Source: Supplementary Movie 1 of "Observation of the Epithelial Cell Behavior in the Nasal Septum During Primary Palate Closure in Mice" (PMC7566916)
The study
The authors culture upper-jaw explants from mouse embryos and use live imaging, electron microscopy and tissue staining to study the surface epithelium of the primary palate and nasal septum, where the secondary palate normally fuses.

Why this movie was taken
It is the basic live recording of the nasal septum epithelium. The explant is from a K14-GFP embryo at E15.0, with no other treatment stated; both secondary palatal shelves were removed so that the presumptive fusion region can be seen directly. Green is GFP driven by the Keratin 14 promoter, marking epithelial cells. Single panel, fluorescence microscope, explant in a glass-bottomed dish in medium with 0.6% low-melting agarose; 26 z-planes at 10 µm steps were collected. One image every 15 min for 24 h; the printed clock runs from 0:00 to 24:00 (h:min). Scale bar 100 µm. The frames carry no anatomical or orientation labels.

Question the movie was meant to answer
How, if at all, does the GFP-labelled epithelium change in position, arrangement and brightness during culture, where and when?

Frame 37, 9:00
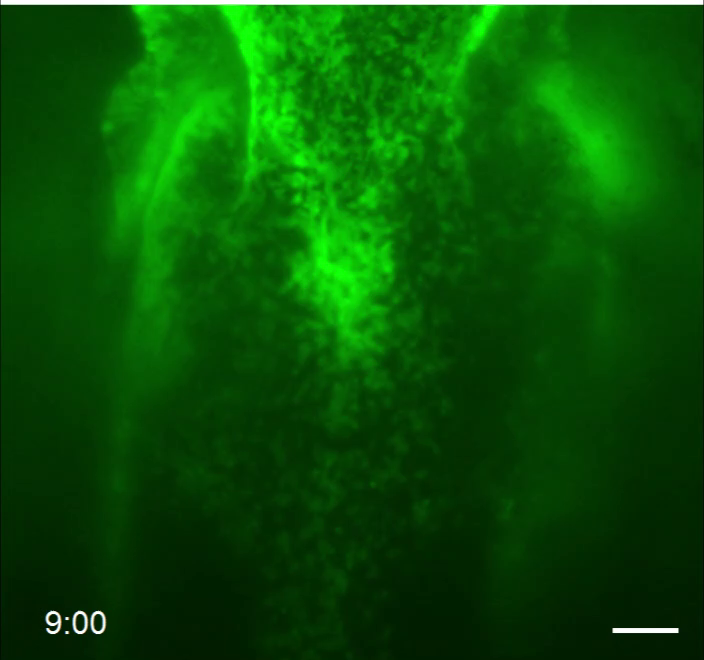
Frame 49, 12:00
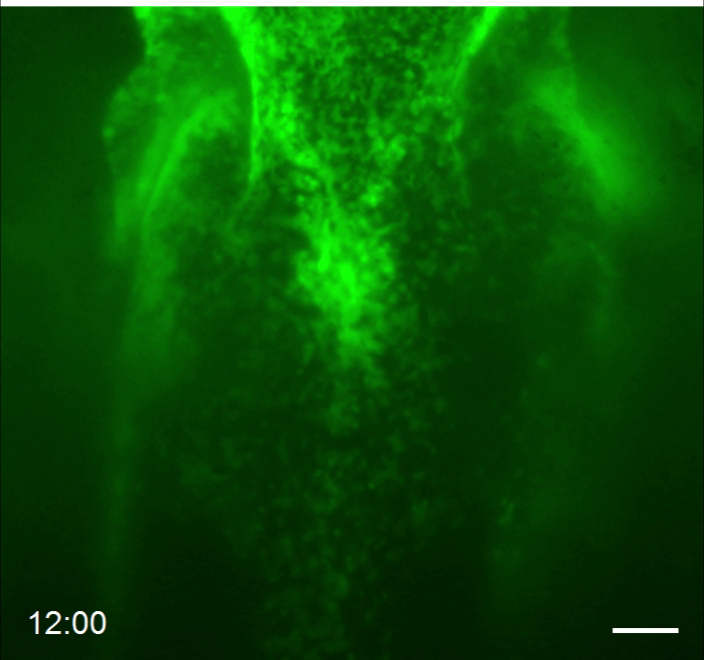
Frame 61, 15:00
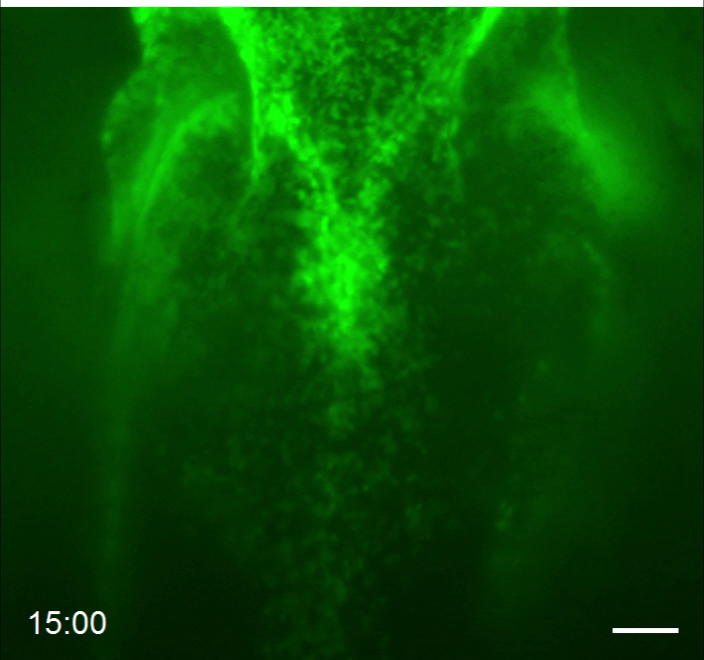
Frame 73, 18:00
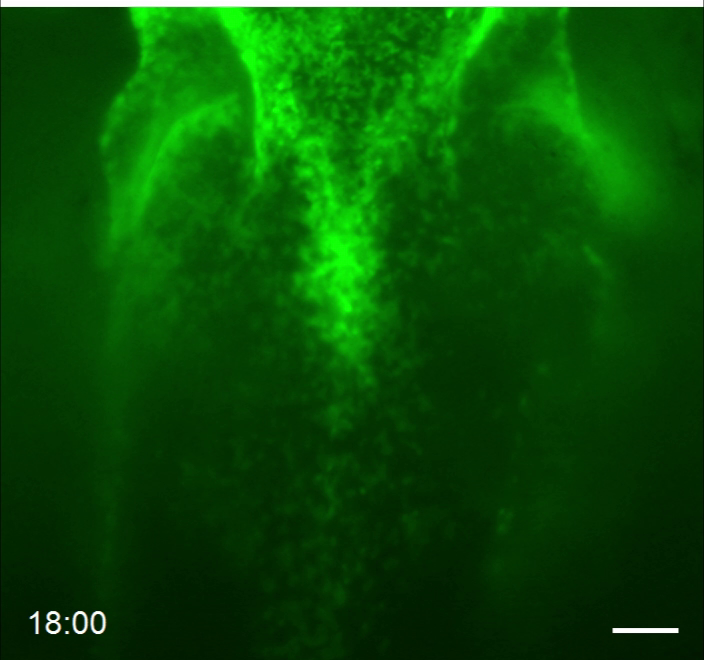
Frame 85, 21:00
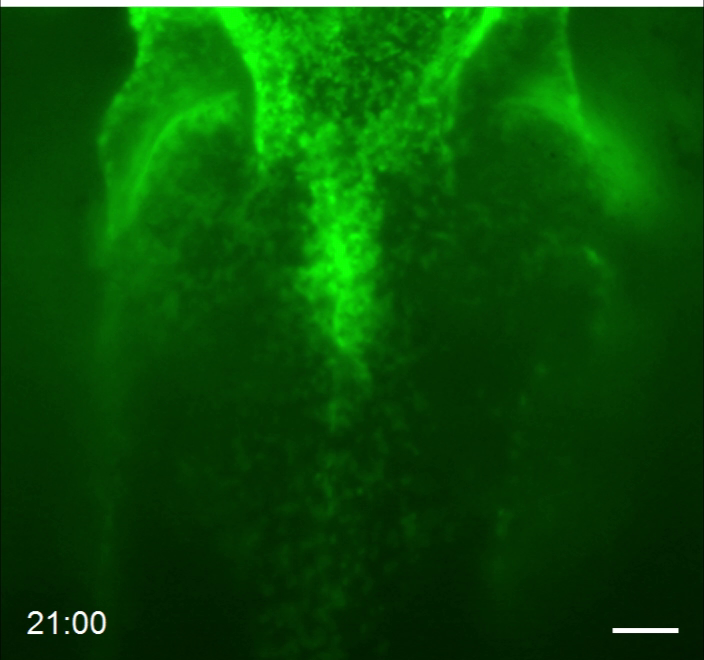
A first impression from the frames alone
Delayed one-sided acceleration of convergence without shelf contact. Frames and earlier measurements: clusters on the opposite flank reach about 4 to 5 µm per hour between 12:00 and 18:00, while the larger-fold side stays nearer 2 to 2.5 µm per hour. Immediate relaxation after dissection should be fastest at the start and then decay, as the sharp edge does. A late rise is hard to explain that way and suggests an active process. Established knowledge: 12 to 18 h after E15.0 falls around the normal palate fusion period. Inference: the epithelium may run an intrinsic fusion programme whose timing does not need a partner. One explant cannot show whether the side bias is real or comes from dissection or tilt.

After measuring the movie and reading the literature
Mouse septum skin narrows in two waves
In the one cultured mouse embryo palate filmed, surface cells of the nasal septum closed on the midline in two waves, at about 4 to 6 hours and again at about 11 to 16 hours; measured from the midline the second wave was on both sides, and what drove it was not tested.

Nothing here tests cause: there is one explant, no labelled mesenchyme, no inhibitor, and the only other movie is different tissue lasting 8 h. Within that limit, the first reader's late speed-up is real, but it is a second wave, and its one-sidedness depends on the frame of reference.

On the right flank, midline-ward speed rises from 1.9 µm/h at 9-12 h to 4.1 at 12-15 h; 74 of 74 right tracks are faster than in the preceding trough. But the right had already peaked near 6.5 µm/h at 4.5 h and almost stalled at 8-10 h.

In the fixed frame the left barely changes, and only 42 of 74 left tracks rise; this favours the reader's version. The midline itself drifts left, however. Measured from nearby midline tracks, the second wave exceeds the trough in 71 of 74 left and 70 of 74 right tracks, with near-equal speeds (3.2 and 3.4 µm/h). Strain near the midline, which needs no reference, is also equal, about 2.5% per hour on each side. The difference between flanks shows peaks of 5.6 and 3.7 µm/h around a trough of 1.7. Synthetic motion is recovered to within about 10%.

The first wave comes with slight head-tail shortening and the second with lengthening, which excludes simple rescaling. But lengthening continues at 20-23 h, so it is not a signature of the second wave alone. Image contrast also falls steadily on the right flank and rises further right, as a slow tilt or rounding would give. Passive reshaping is therefore about as likely as active epithelial convergence.

The source paper reports gathering at 3-8 h and says dynamic migration did not occur afterwards. The first wave is thus in print; the second is not described, though its Figure 3 shows narrowing. The partner-free intrinsic programme is the paper's own conclusion, for extrusion. A simple age timer is weakly supported: E14.5 explants kept 24 h show no protrusion, E15.0 explants do after 12 h, although protrusion is not speed.

The nearest other result is delayed, ROCK-dependent movement in unpaired shelves; a later study holds that contact matters and that such cultures may alter behaviour. What remains new is the second wave and its presence on both sides, in one explant. The next test is several explants from several ages, with mesenchyme labelled and ROCK inhibited before 10 h.

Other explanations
1. Passive shape change of mesenchyme or explant (rounding, tilt, narrowing) carrying the epithelium: 40-45%. For: left outer field moves left from about 11 h; right-flank contrast falls while far-right sharpens. Against: that optical change is gradual from about 6 h and does not pulse; both sides shorten equally near the midline; no in-plane rotation or isotropic scaling. Cannot be excluded.
2. Truly one-sided acceleration: 15%. For: fixed-frame right 4.1 vs left 2.2 µm/h; only 42/74 left tracks rise. Against: 71/74 left tracks rise relative to the midline; equal strain. It depends on choosing the midline as reference.
3. Delayed dissection relaxation or agarose settling: 25% for the first wave, 10% for the second. The right starts slowly (0.3 µm/h at 0-3 h), so neither wave is a simple decay.
4. Tracking, compression or re-alignment artefact: 5%. Synthetic control passes; L minus R is immune to translation.
5. Temperature, medium or phototoxic event near 10-11 h: 10%. No such record in the Methods passages read; untested.
Percentages for 1, 3, 4, 5 are rough and overlap.

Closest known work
Nearest: PMC7566916 (source, opened), same movie. Same: contact-free programme, gathering at 3-8 h. Left as new: a second wave at about 11-16 h, where the paper reports no dynamic migration, and its presence on both sides relative to the midline.
PMC6562562 (Aoyama 2019, opened, passages): unpaired K14-GFP shelves; subtle movement to 4 h, bulging at 8 h, exposure expanding from 12 h, ROCK dependent, no partner. Same kind: delayed partner-free movement. Differs: tissue, retraction with mesenchymal exposure; no two-wave timing in the passages read.
PMC4388528 (Kim 2015, opened, passages): convergence and extrusion needing actomyosin, Myh9 raised at the septum-shelf fusion point. Differs: seam between shelves.
PMC9188751 (Development 2022, opened, passages): argues contact is needed and unpaired-shelf behaviour may be altered; main contrary view.
PMC6060112 (search abstract only): Runx1-Stat3-Tgfb3 in septum; no motion.

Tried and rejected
Whole-frame drift as sole cause: rejected. In-plane rotation and isotropic rescaling: rejected. Jittery frames 46-50: rejected. Tracker bias: rejected by synthetic control. A distinct convergent-extension signature for the second wave only: withdrawn, since AP lengthening continues at 20-23 h. Tilt or focus: rerun at useful precision; a real right-side optical change exists, so this rival stays. Single-frame velocities too noisy. Outer-right field low in texture. Searches for two-phase convergence found no match, open PMC only.

